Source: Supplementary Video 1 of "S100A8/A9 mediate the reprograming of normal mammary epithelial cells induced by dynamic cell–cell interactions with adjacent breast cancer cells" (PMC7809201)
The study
The authors grow human MCF10A cells, a non-tumorigenic mammary epithelial line, together with human breast cancer cell lines, and ask whether and how the cancer cells affect their non-tumorigenic neighbours.

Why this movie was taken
It is part of the basic description of the direct co-culture, in which both cell types share one dish. MCF10A cells carry GFP (green) and MDA-MB-231 breast cancer cells carry RFP (red); both were labelled with lentiviral vectors. The colours mark cell identity, not an activity. The grey layer looks like transmitted light; some cells show little or no colour, and the paper does not identify them. About 9,000 MCF10A and 20,000 MDA-MB-231 cells were seeded in an 8-well chamber and grown for 24 h before live confocal imaging at a fixed position. Single panel. The methods give one image every 10 min for 16 h; the printed clock runs from 0 to about 15 h 56 min. The file has more distinct frames than that interval predicts, so the step per frame is unsure. Scale bar 25 µm.

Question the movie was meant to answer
How do the two cell types move and behave, alone and relative to each other, when cultured together?

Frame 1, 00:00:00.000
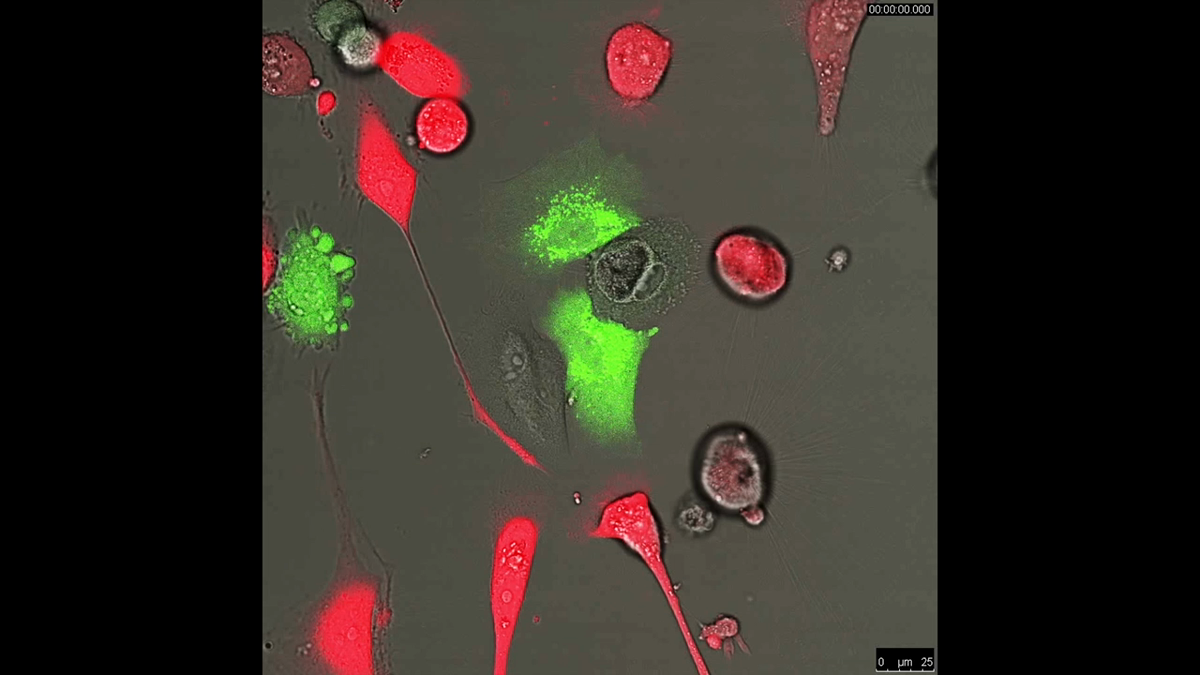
Two human breast lines share this dish: MCF10A, non-tumorigenic epithelial cells marked with GFP, and MDA-MB-231 cancer cells marked with RFP. In other work, MCF10A cells spread flat and hold neighbours through E-cadherin junctions, whereas MDA-MB-231 cells, mesenchymal and nearly E-cadherin-free, crawl singly. The recording asks how each behaves when they meet.

After a day together the culture is sparse, leaving open substrate to migrate across. Two spread MCF10A cells form a loose central island with two unlabelled cells of unknown identity. One of these holds a large round body beside what may be a displaced nucleus, either a big vacuole or an engulfed cell. The upper MCF10A cell has a broad, thin lamella and GFP-bright puncta around its nucleus, probably vesicles.

Several MDA-MB-231 cells are spindle-shaped and polarized; one trails or extends a process several cell-lengths long toward the island. Others are round, either dividing or weakly attached. Fine fibres radiating from a faintly RFP-positive round cell are probably retraction fibres, implying it was recently spread.

At the field's edge, an MCF10A cell beside an RFP-positive cell is covered in blebs, so its cortex is contracting or detaching from the membrane. Apoptosis is possible, but one frame cannot establish death or its cause.

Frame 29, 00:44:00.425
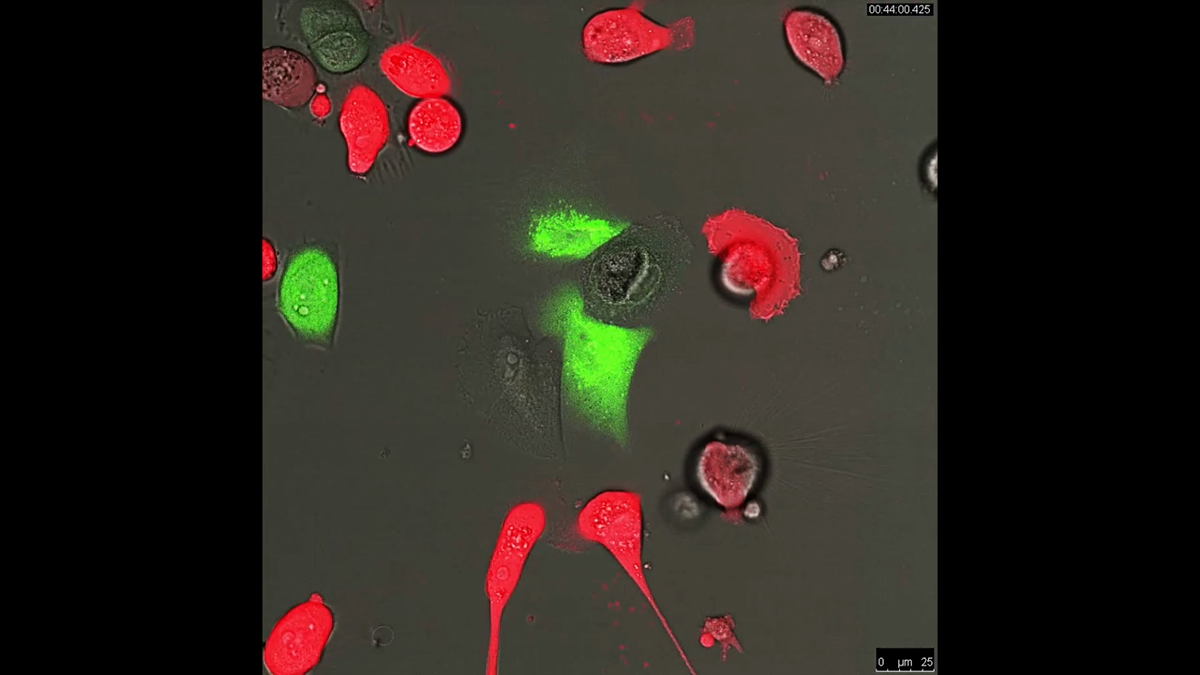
The MDA-MB-231 cells are rapidly remodelling adhesion and shape, while the central MCF10A island stays put. The process reaching toward the island collapses almost completely within about 14 minutes, pooling RFP-filled cytoplasm in a bulb at its tip. The last stub then shortens slowly as the body shifts away, so it behaved as a trailing tail, not an advancing protrusion. Adhesion release followed by elastic and myosin-driven recoil probably explains this. Two other tails shorten in the same period, which is either ordinary migration or a shared response to the start of imaging.

Beside the island, a round MDA-MB-231 cell spreads a broad, crescent-shaped lamellipodium, probably Arp2/3-driven, on the side facing away from the MCF10A cells. Another elongates behind a small front.

The blebbing MCF10A cell becomes smooth-edged and oval by about 30 minutes, arguing against the apoptosis I raised earlier; its cortex has evidently restabilized. The upper island cell's lamella recedes.

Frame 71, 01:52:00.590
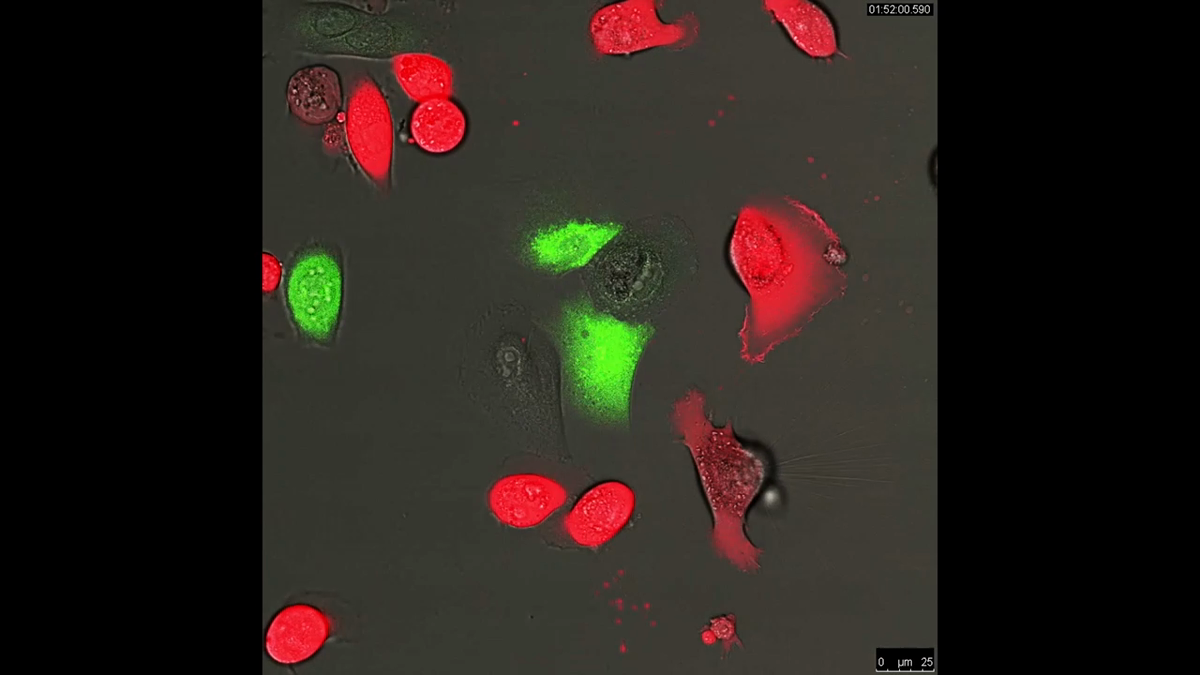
The MDA-MB-231 cells are losing and gaining adhesion independently, some contracting while others spread. The two cells below the island both lose their long tails. One shortens over about half an hour. The other holds until about 1:18, then recoils at least 40 µm within 10 minutes with a bulb at its tip, again fitting sudden adhesion release. Their fronts advance little, so both end up oval and less polarized, side by side.

Meanwhile the round cell with retraction fibres respreads without dividing, sending out blunt, sheet-like processes at opposite ends, one toward the island. Its old fibres remain attached. The crescent cell flattens and widens its lamellipodium into a fan, its body following away from the MCF10A cells. This simultaneous spreading weakens the idea of a shared contraction at the start of imaging.

The central MCF10A cells hold position, but the faintly GFP-positive pair in the upper cluster flattens and elongates, so MCF10A cells are not all static.

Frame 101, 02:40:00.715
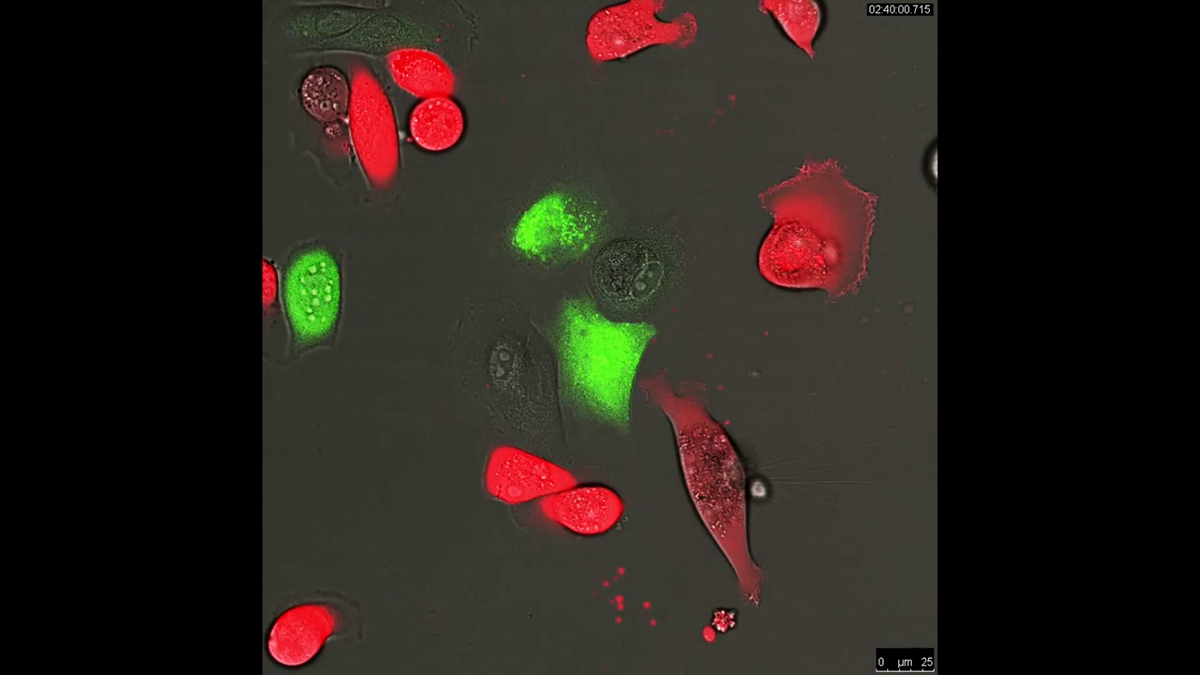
The MDA-MB-231 cells are now resolving competing protrusions into a single axis. The fan-shaped cell's lamellipodium had stretched into two arms. The arm nearer the island keeps extending until about 2:08, then narrows, ruffles and is absorbed by 2:32, while the far side keeps a broad ruffling edge and the body shifts away from the island. Probably Rac-driven actin assembly wins at one edge while RhoA and myosin retract the other.

The cell that respread becomes a spindle, pushing its two ends apart. Its forked front advances nearly 20 µm until it lies at or very near the lower MCF10A cell, which does not visibly recoil. Contact itself is not certain.

The MCF10A cell at the field's edge blebs again around 2:16 and is smooth by 2:24, so its blebbing is episodic and reversible, further against apoptosis. The upper island cell withdraws its pointed end from the vacuolated neighbour and shifts away, so the island is less fixed than I described.

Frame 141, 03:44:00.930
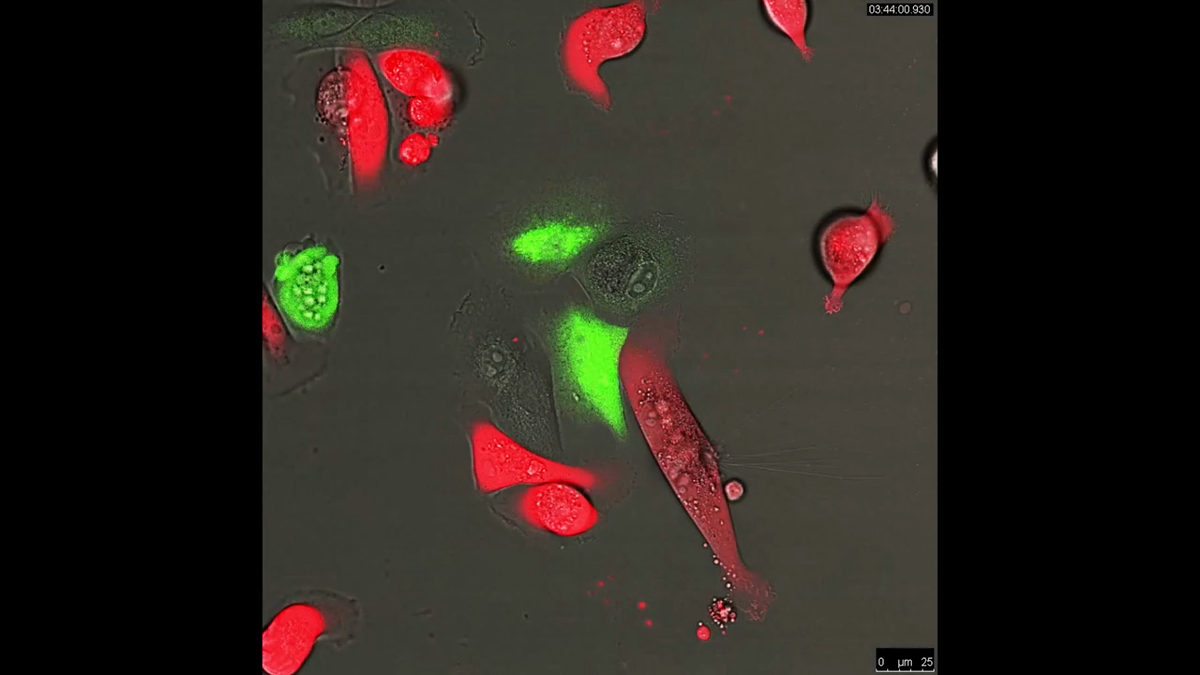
The spindle MDA-MB-231 cell now comes flush with the lower MCF10A cell and glides along its flank, instead of stopping or turning back. By 3:00 its forked tip has broadened into a blunt lamella, which advances about 30 µm toward the vacuolated neighbour. From about 3:12 the MCF10A cell draws in its adjacent corner, and its footprint falls by about a sixth between 2:52 and 3:31. It had already lost about a fifth before the two met, so contact may have added to a shrinkage under way rather than started it.

The fan-shaped cell sharpens its polarity, drawing its rear to a point by 3:22 behind a crescent front, then collapses between 3:34 and 3:44 into a rounded body with two stubs. Contractility probably overtook adhesion; mitotic rounding is possible.

In the upper cluster, an MDA-MB-231 cell that has been round since the start elongates from about 3:02, buds at one end by 3:08, then throws out large, changing lobes. By 3:24 it is at least two bodies. Elongation followed by splitting favours a violently blebbing division; death is still possible.

The edge MCF10A cell blebs at 3:00, smooths by 3:12 and blebs again at 3:40-3:44, suggesting recurring cycles of cortical contraction and repair.

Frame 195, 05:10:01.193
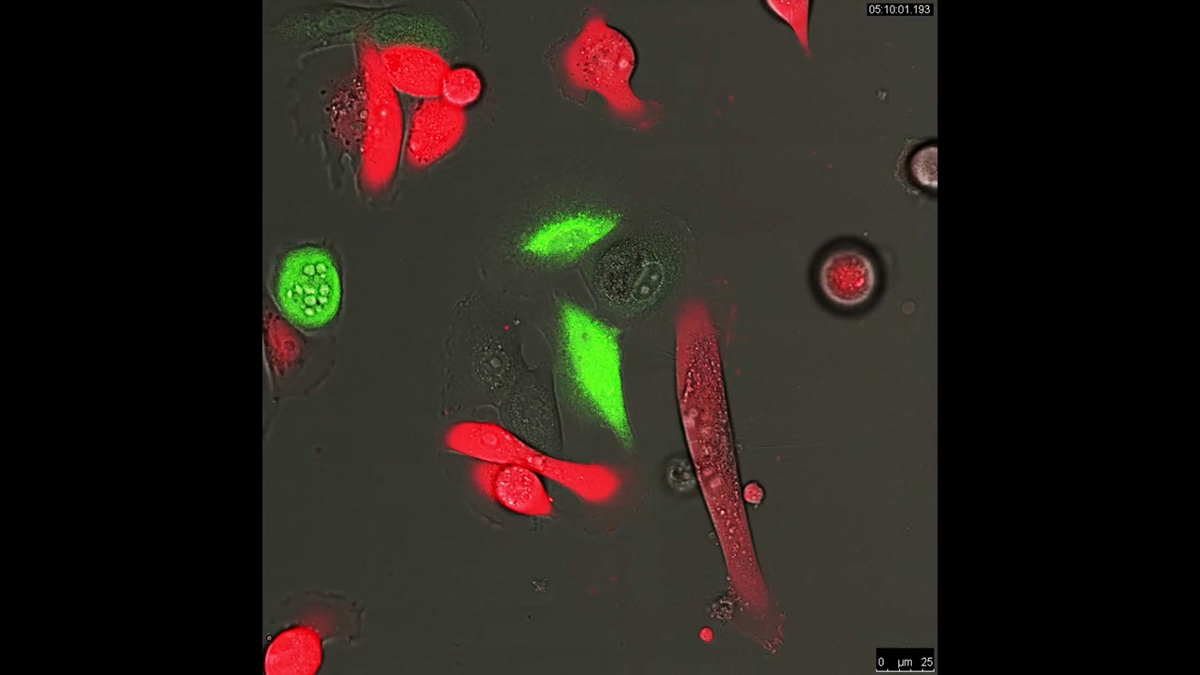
The spindle MDA-MB-231 cell breaks off its encounter with the lower MCF10A cell, so gliding along the flank was not lasting attachment. Its front widens by 4:26, then peels away until only the MCF10A cell's upper corner, drawn to a thin point, nearly reaches it at 4:56. By 5:10 the front has narrowed and swung more than 20 µm clear while the opposite end extends away. The fast final step suggests a weak adhesion giving way; contact-induced repolarization or ordinary front switching are alternatives. The MCF10A cell keeps its place and shape.

The former fan cell is fully round by 3:58 and stays round without dividing, which fits mitotic arrest or delay, or persistent detachment.

In the upper cluster, two of the lobes join by 4:40 into a spreading MDA-MB-231 cell, while a third, which had ridden over a neighbour, remains as a small round body. This argues against death of the whole cell; recovery from blebbing or abnormal division remain.

The edge MCF10A cell blebs once more at 4:24-4:28, about 43 minutes after its last burst and weaker, then stays smooth. The last four bursts are almost evenly spaced, as if contraction were pacing itself. Meanwhile bright, round inclusions have gathered until about a dozen fill the cell, probably vacuoles, a sign of stress short of death.

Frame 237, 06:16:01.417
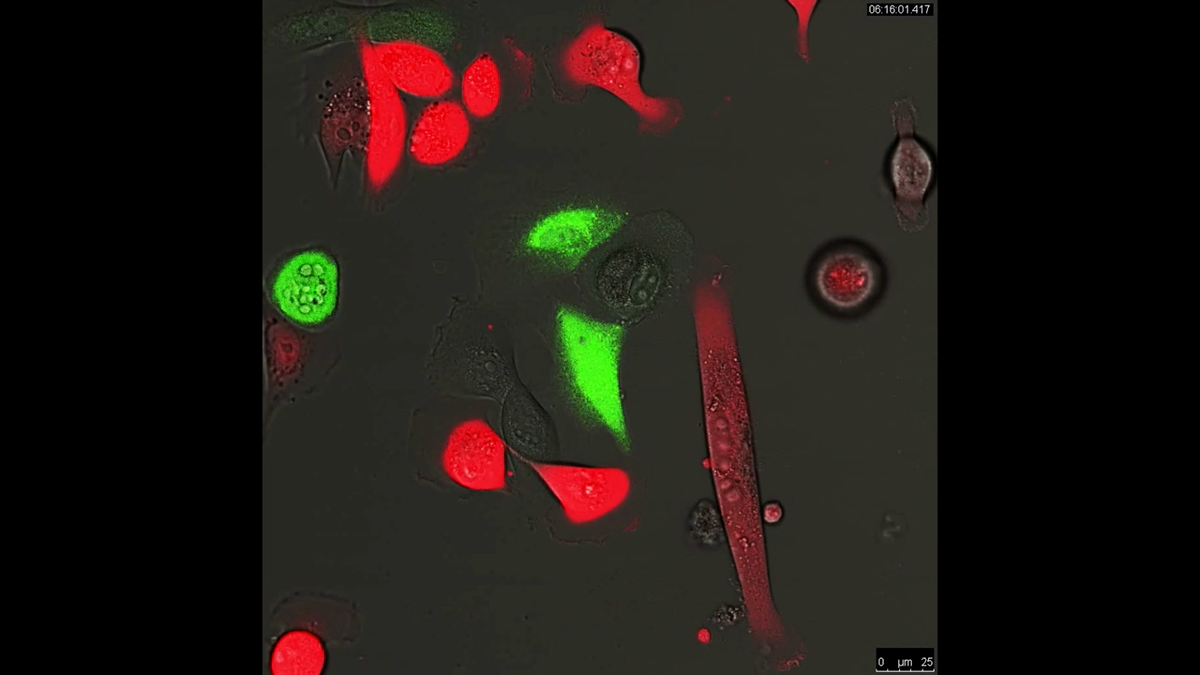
The paired MDA-MB-231 cells below the island separate. The upper one, which lay across its partner, keeps its outer end anchored until 5:32, then pulls it in by roughly 25 µm within 12 minutes as that part thickens and lifts. By 6:16 only a thin tail remains, running past the lower unlabelled cell to the partner's near corner, while the body gathers behind a broad front with a thin lamella. Its partner spreads the opposite way. Rear contraction probably loaded the adhesions until they gave way; contact repulsion is possible, though the two cells still seem joined. The unlabelled cell narrows from 5:44, perhaps through shared tension.

In the upper cluster, the small round body extends an RFP-positive lamella from 5:44 and is a separate oval cell by 6:16. It is therefore a living cell, which strengthens division, with violent blebbing during cytokinesis, over simple blebbing recovery.

A faint MDA-MB-231 cell at the opposite edge spreads flat sheets at both ends, while the former fan cell stays round and undivided. The lower MCF10A cell again holds its place.

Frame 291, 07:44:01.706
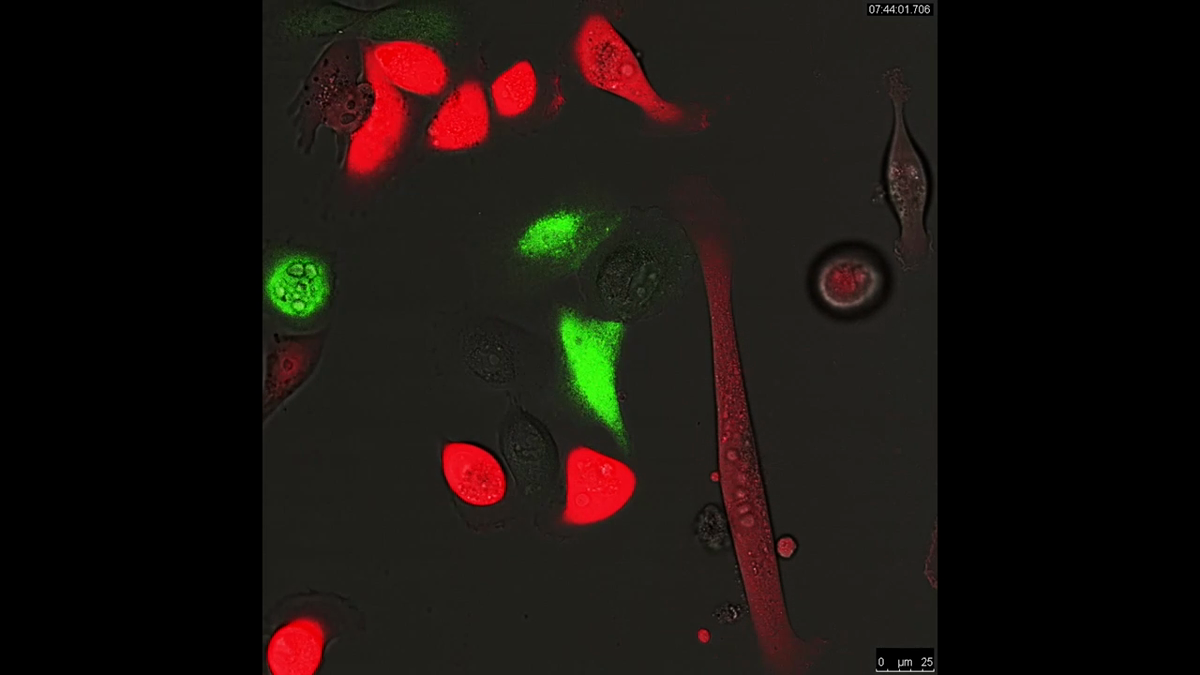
The two MDA-MB-231 cells below the island remain mechanically linked for most of an hour. Their tail is now a taut thread about 30-35 µm long, which hardly lengthens between 6:36 and 6:46. By 7:00 the link is gone. The upper cell absorbs its stub by 7:30, while the partner, pulled out no longer, turns back and settles against the unlabelled cell. A late-resolving cytoplasmic bridge or a stretched adhesion could explain this; release of tension alone would not necessarily drive the return.

The unlabelled pair also loosens, its contact thinning until a gap, crossed at most by a thin thread, opens by 7:44.

The faint spindle MDA-MB-231 cell, which had swung clear, sends its front back roughly 40 µm along the vacuolated cell's flank, while its body shifts the other way. Its earlier departure was therefore not lasting avoidance of the island.

The former fan cell stays round for almost four hours, unusually long for normal mitosis, favouring arrest or detachment.

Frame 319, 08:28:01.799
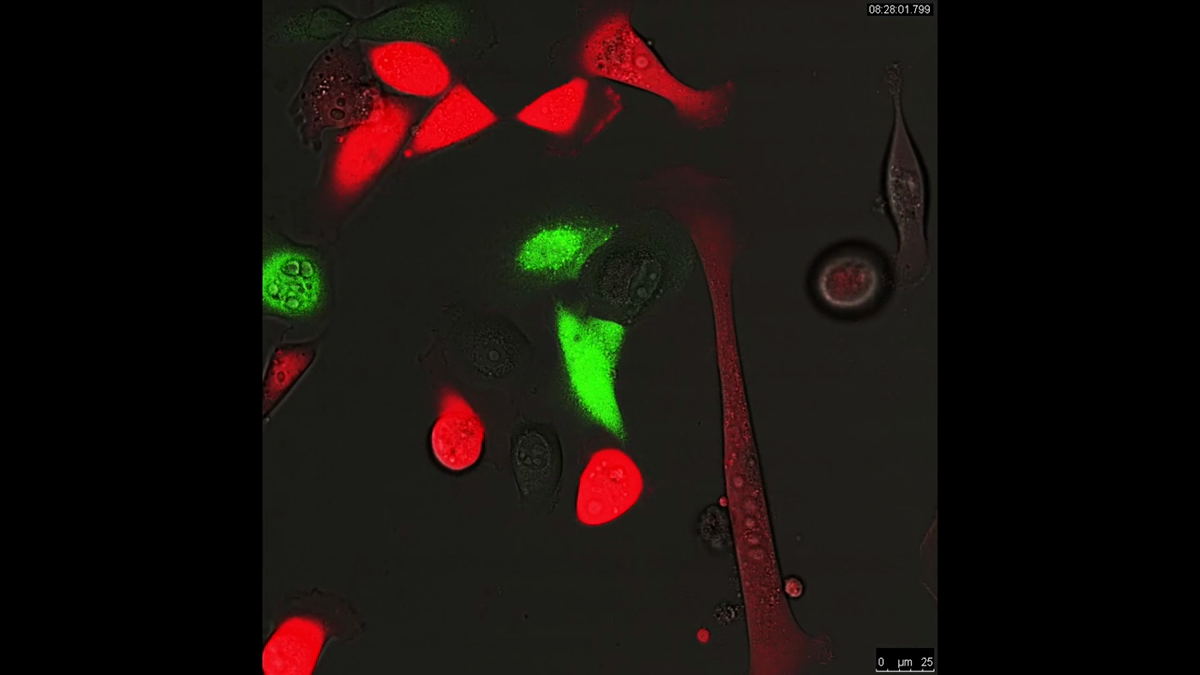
The MDA-MB-231 cell next to the lower MCF10A cell repeats the brief encounter seen with the spindle cell. It leaves the lower unlabelled cell, elongates, and by 8:06 sends a small front to the MCF10A cell's trailing tip. By 8:14 that front has collapsed, leaving a notch, and the cell rounds up nearby. The MCF10A cell barely responds. Contact-triggered retraction is possible, but so is a protrusion failing by chance.

The MDA-MB-231 cell across the unlabelled cell polarizes into a teardrop, then retracts its rear by roughly 15–20 µm between 8:14 and 8:20, carrying its body toward the upper unlabelled cell. Myosin-driven rear release probably explains the jump. The thread joining the unlabelled pair disappears, and the lower one shortens.

In the upper cluster, the two presumed daughters move apart with tapered ends facing each other, as if tension acts through a thin link, while one ruffles outward. This suits a late cytokinetic bridge, though a stretched adhesion would look similar.

